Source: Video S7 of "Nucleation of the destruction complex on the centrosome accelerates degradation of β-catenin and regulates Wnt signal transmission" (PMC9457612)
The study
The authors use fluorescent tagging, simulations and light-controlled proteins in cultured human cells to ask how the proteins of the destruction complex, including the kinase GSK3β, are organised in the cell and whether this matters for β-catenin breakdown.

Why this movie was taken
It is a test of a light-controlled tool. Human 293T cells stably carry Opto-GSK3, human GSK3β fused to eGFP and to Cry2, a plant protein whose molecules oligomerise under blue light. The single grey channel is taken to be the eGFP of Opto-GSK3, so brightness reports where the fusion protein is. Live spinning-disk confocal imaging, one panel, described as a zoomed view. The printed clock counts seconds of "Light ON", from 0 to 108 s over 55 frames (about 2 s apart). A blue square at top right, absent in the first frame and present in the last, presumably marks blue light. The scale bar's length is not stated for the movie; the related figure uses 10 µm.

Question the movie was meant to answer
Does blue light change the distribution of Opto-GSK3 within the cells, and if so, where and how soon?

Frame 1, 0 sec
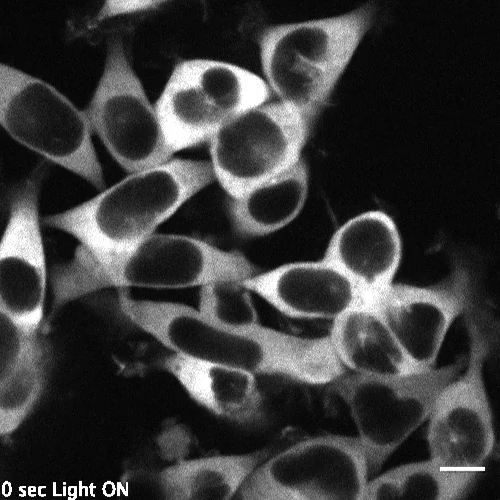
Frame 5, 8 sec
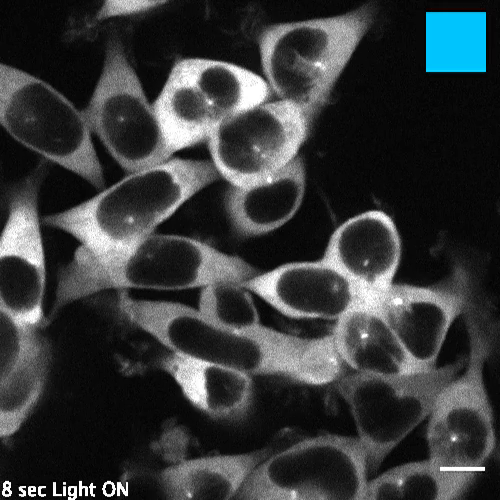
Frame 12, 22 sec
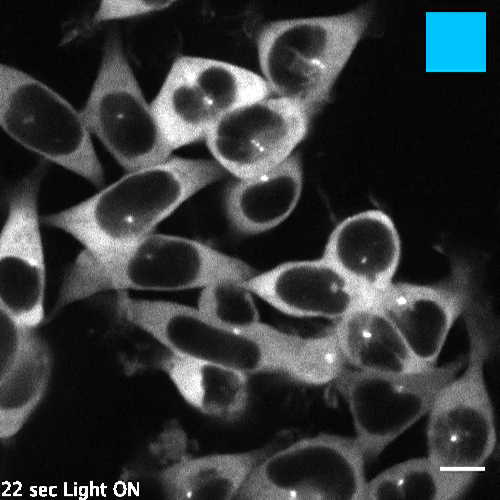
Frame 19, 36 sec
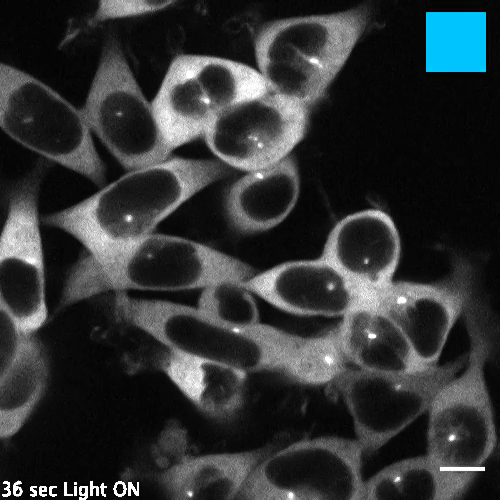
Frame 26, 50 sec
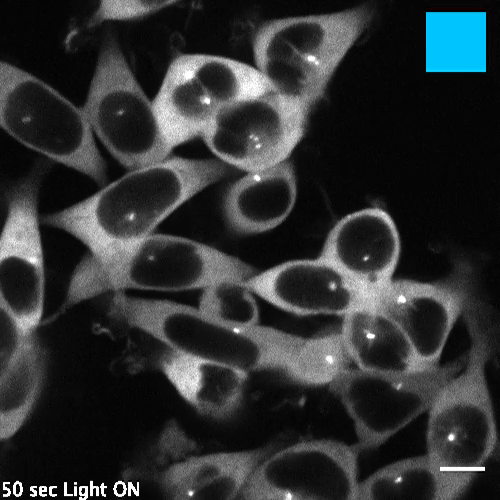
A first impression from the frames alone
Light concentrates Opto-GSK3 at a few pre-marked perinuclear sites instead of nucleating clusters through the cytoplasm. Frames: several future sites are faintly marked at 0 s, distinct puncta are present by 8 s, and most of the gain comes within about 20 s. No scattered clusters appear and none are seen merging. Established: Cry2 self-association alone has no reason to choose one place per cell. Inference: an existing structure, probably the centrosome, captures oligomers or seeds their growth. Tiny light-induced gains in valency would then be enough to target a kinase to an organelle.

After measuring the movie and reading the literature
Blue light gathers GSK3 beside the nucleus
Within seconds of blue light, a light-sensitive version of the kinase GSK3β brightened at all 20 fixed spots measured beside or over nuclei, probably the centrosomes, which is the result the source paper already reports and plots.

What could not be tested comes first. The movie has no centrosome marker, no Cry2-eGFP control, no mutant and no assured dark baseline, and none of the other movies opened carries Opto-GSK3. The place where the protein gathers and the mechanism are inferred.

What is seen is solid. I measured 20 curated sites in about 18-19 cells of one field. The spot-to-surround ratio rose in 19 of 20 by about 8 s and in 20 of 20 by about 22 s. Raw brightness also rose in 20 of 20, and in 12 of 12 unsaturated sites, while the field dimmed. Three quarters of the late gain was in by about 22 s. Other bright points followed in the same way had a median fold of 1.03; 16 of 20 sites exceeded the 95th percentile of these controls and 4 did not.

Some results cut against a strong form of the finding. Only 14 of 20 sites were clearly marked at 0 s, with small comparison sets. At least four cells had no counted site. Three of 20 sites fell back later. 33 of 223 control points rose by 15% or more and were not inspected singly, and my test for fine cytoplasmic clusters was confounded by movement. 'No scattered clusters' therefore means none visible in three zooms.

The reader's interpretation, capture or seeding at an existing structure, probably the centrosome, is the best one, at about 85% for the centrosome. One site lies at the focus of radiating threads. In other cells the paper shows destruction-complex components, GSK3β included, overlapping γ-tubulin. Its GM130 images show that Golgi lies close by, so position alone does not decide. Because the cause is untested, I call the interpretation partly supported.

The source paper already makes the claim. It states that light raised centrosomal enrichment, gave strictly one or two perinuclear puncta and formed no extracentrosomal condensates, in contrast with Cry2 alone. Fig. 4A draws the alternatives, 4B shows these same cells and 4C plots the change. I find a doubled ratio by 10 s in 0 of 20 sites but a doubled excess in 18 of 20, so that mismatch is a matter of definition; one cell has three dots. What is left as new is a count of early marking. Interest is low.

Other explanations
1) The Cry2-eGFP part alone picks this place: about 10%. For: no such control was found, and tag and concentration affect CRY2 clustering. Against: the paper cites work with Cry2 alone that gave extracentrosomal condensates.
2) Another perinuclear structure, such as Golgi: about 10%. For: in Fig. S2B component dots lie on or close to GM130 signal, so nearness to the nucleus does not separate the two. Against: compact single or paired dots, an aster-like focus.
3) Bleaching or focus: about 2% for the rise as a whole. Against: raw brightness up in 20 of 20, controls' median fold 1.03. Focus or movement may explain the 3 of 20 late falls.
4) Scattered clusters form and merge: about 4%. Against: none seen in three zooms at 2 s spacing. For: fine clusters below resolution are not excluded, since the granularity test was confounded and 33 of 223 control points rose.

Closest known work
Nearest, opened: PMC9457612 (the source). Same movie, cells, effect and centrosome reading; what is left is only the per-site count of marking at 0 s and the small differences in early size and dot number. PMC5482817 (opened, passages): CRY2 clustering depends on tag and concentration; no centrosome seeding in those passages. PMC9565305 (commentary on the source): tried, not available. Abstract openings only: PMC4880864, APC at the centrosome, weakly retained; PMC3498349, Axin-γ-tubulin association controlled by PLK1; PMC8497513, Polycomb condensates seeded at existing marks.

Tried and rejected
Difference-of-Gaussians list and whole-field gain map, swamped by cell edges: gains and losses were about equally many (460 against 502 at the lowest threshold). First tracking script gave no output. Fixed-mask granularity, confounded by movement. Bleaching as the cause, rejected on raw brightness in 20 of 20 and on 223 control points. The missed 10 s doubling was not kept as a finding because it reverses with the definition.

